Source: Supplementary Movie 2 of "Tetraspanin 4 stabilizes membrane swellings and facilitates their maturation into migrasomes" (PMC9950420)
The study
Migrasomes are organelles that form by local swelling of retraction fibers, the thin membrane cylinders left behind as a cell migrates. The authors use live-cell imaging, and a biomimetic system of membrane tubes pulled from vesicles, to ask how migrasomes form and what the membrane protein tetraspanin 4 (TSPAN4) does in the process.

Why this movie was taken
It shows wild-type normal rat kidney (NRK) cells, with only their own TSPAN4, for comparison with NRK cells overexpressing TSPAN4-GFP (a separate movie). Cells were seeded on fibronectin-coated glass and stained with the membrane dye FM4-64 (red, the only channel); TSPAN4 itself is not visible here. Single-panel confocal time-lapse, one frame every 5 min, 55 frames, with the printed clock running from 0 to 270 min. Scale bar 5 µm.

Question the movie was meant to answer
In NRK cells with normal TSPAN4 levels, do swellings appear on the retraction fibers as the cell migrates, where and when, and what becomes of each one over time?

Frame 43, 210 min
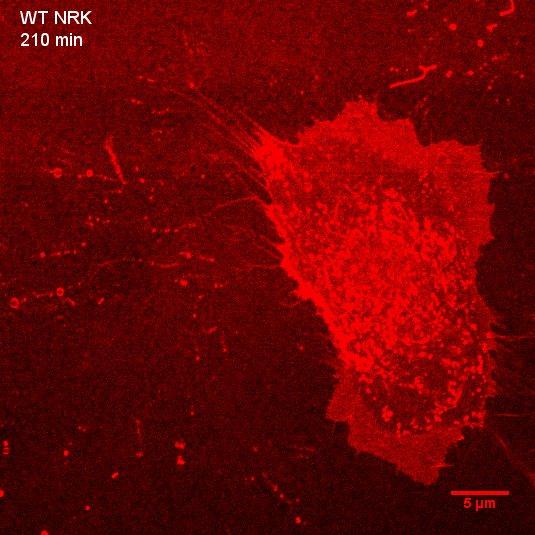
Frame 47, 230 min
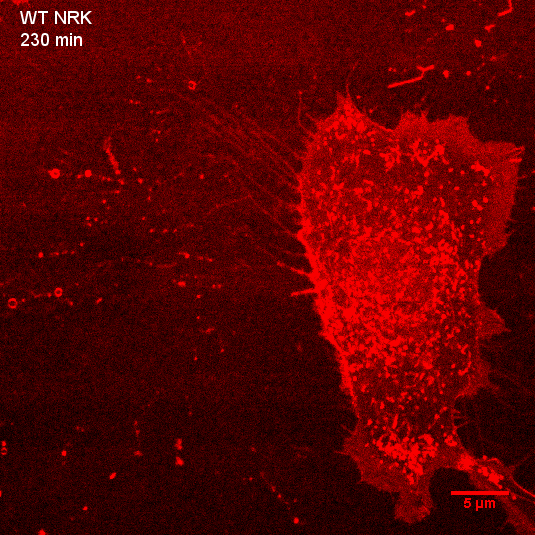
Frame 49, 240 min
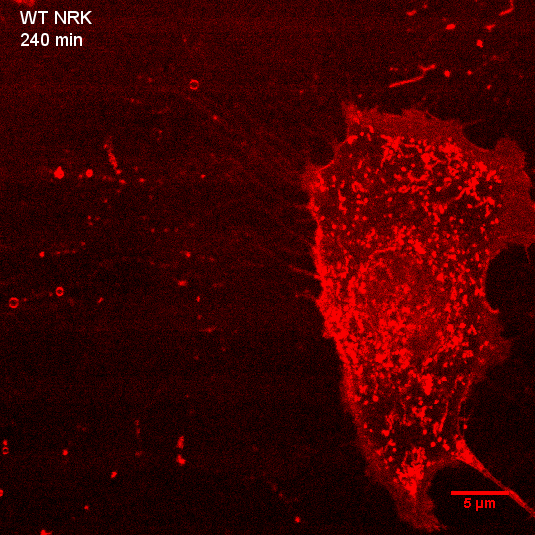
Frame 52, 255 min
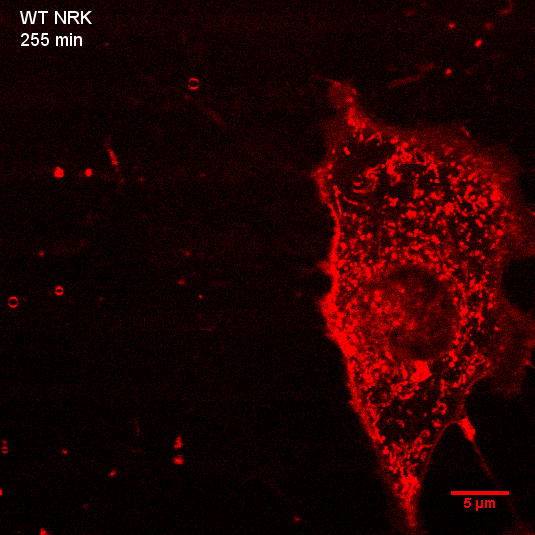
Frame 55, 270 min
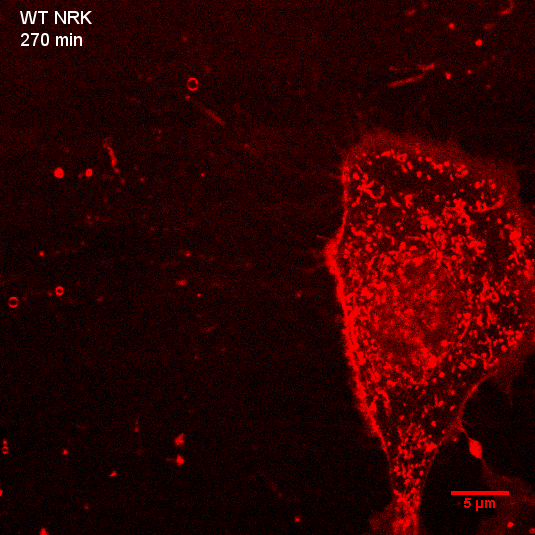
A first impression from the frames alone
Two neighbouring migrasome candidates on one fiber fill and brighten within about 5-10 min of each other, while older ones stay hollow. Seen: the inner upper ring loses its lumen by about 220 min and the outermost between 220 and 225. Both then stay filled, compact and in place to 270, with roughly twice their earlier signal. The lower pair stays hollow, which argues against focus or a general rise in dye as the only cause. The fate also does not follow age: the upper rings opened at about 95-110 min, whereas the lower ones opened by 50 and 90. Inference: the near-synchrony along one fiber could reflect a shared event, such as a break or leak in a continuous tube, a tension change, or local dye entry. Known from other work: FM4-64 lights up membranes it can reach, and migrasomes can contain internal vesicles, so a leaky wall would stain the contents. Collapse or folding is an alternative.

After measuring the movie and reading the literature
Two neighbouring hollow migrasomes fill with dye
Two small membrane bubbles left behind by a crawling cell lost their dark centres and brightened within about five minutes of each other, while two others nearby stayed hollow; the likeliest reason, not directly tested, is that the bubbles leaked or ruptured, which is a known fate.

What is missing comes first: no movie here has a z-stack, a luminal marker or a leak probe, and synchrony along fibers was not tested statistically. Leak is therefore an inference.

As an NRK cell crawls away it leaves thin fibers carrying swellings that look like hollow rings in the membrane dye FM4-64. The first reader saw two neighbouring rings fill and brighten late in the movie while an older pair stayed hollow. That is real: it happens in 2 of 4 old rings in this one cell. At matched focus, the centre-to-rim ratio rises from 0.11 to 0.99 and from 0.25 to 0.96, against 0.08 and 0.23 at the end in the lower pair; total signal rises 1.86- and 1.64-fold despite clipping, against 0.99 and 1.17. A new fifth ring is hollow in the same late frames.

The timing needs correcting. In frames 43-46 all four old rings look partly filled because focus shifts, and the inner upper ring had already shrunk and dimmed at its centre. The lasting change is a jump in signal at 225-230 min in both rings. The outer ring then becomes irregular.

Similar changes occur in three of four other movies opened. In Movie 3 about sixteen rings become filled lumps, mostly within one or two frames. But only 5 of 14 measured events gained at least 1.2-fold in signal, and 4 fell. Many could be collapse without dye entry. In Movie 1 one free migrasome turns from a green ring to a red clump and one branched fiber reddens. Cautions apply: fiber GFP was falling beforehand, control migrasomes also vary about twofold in red, and a control fiber later lost GFP without reddening. Leak or rupture is the best single account of the two rings (about 60%); collapse and capture of debris remain open, and light damage may be the trigger.

Synchrony along a fiber is the part that could be new, and it is weak: one pair here, and 2 of 3 close pairs in Movie 3, where fibers cannot be traced. The third pair was 105 min apart, and another filled ring had a hollow neighbour. The upper fiber was beaded before filling, so a fresh break is a poor trigger.

I found no description of filling in the source passages searched, Fig. 1 or Fig. S4; Figs 2-5 and S1-S3 images were not opened. The nearest paper opened, PMC9023195, already states that migrasomes rupture and release contents. What is left is a timed example, with a practical caution: a filled FM4-64 spot need not be a young migrasome.

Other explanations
1) Focus or display (5%): explains frames 43-46 in all four old rings; excluded for frames 49-55 by the focus-matched comparison and three hollow rings.
2) Collapse or folding without leak (20% for U1/U2; may be the main process in Movie 3, where 9 of 14 events show no clear signal gain). For: irregular shapes. Against for U1/U2: signal rose and U1's thresholded area grew from 87 to 113 px, though folding into the focal plane could raise a single-plane signal.
3) Fusion with or capture of debris or vesicles (15%): U1 has a one-sided lump after frame 48; needs two captures within 5 min.
4) Light damage as trigger of a leak: not excluded; compatible with the main explanation. No unexposed control.
5) Chance coincidence of independent events: the default for the synchrony. Hand estimate from 16 Movie 3 events: 13 of 120 pairs lie within one frame (0.11), so 2 of 3 gives p about 0.03, but the 30 px cut was chosen after seeing the pairs, fiber membership is unknown, and it is not a permutation test.

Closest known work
Nearest opened: PMC9023195 (keyword passages), a review stating that migrasomes released after fiber breakage can rupture and release their contents. Same: late loss of integrity. Left as new: only the FM4-64 hollow-to-filled timing in 2 of 4 rings of one cell, and a possible link between neighbours; neither appeared in the passages returned.
PMC9786993 (abstract only): 'rupturing or leaking' as a mode of action.
PMC12365025 (abstract only): fibers rupture as migrasomes mature.
PMC9950420 (source; keyword passages): tube rupture in vitro and early dissipation, not filling.
The primary 2015 migrasome paper was not opened. Two searches only, so absence from print is weak.

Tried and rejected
First crops used wrong coordinates. The first radial-profile pass was poorly centred and replaced by a check. A check failed; a check returned nothing. The Movie 3 detector (49 rings, 24 events) includes false hits (scale-bar text, rings that stayed hollow, places the cell crossed); about 16 events survive, including two found by eye, and 14 have a signal measurement. The Movie 4 detector was too strict (7 rings, 2 events). Movie 1 boxes were fixed, not tracked. A formal permutation test of synchrony was not run. Counter-evidence to synchrony: the third close pair in Movie 3 filled 105 min apart, and another filled ring's neighbour stayed hollow.

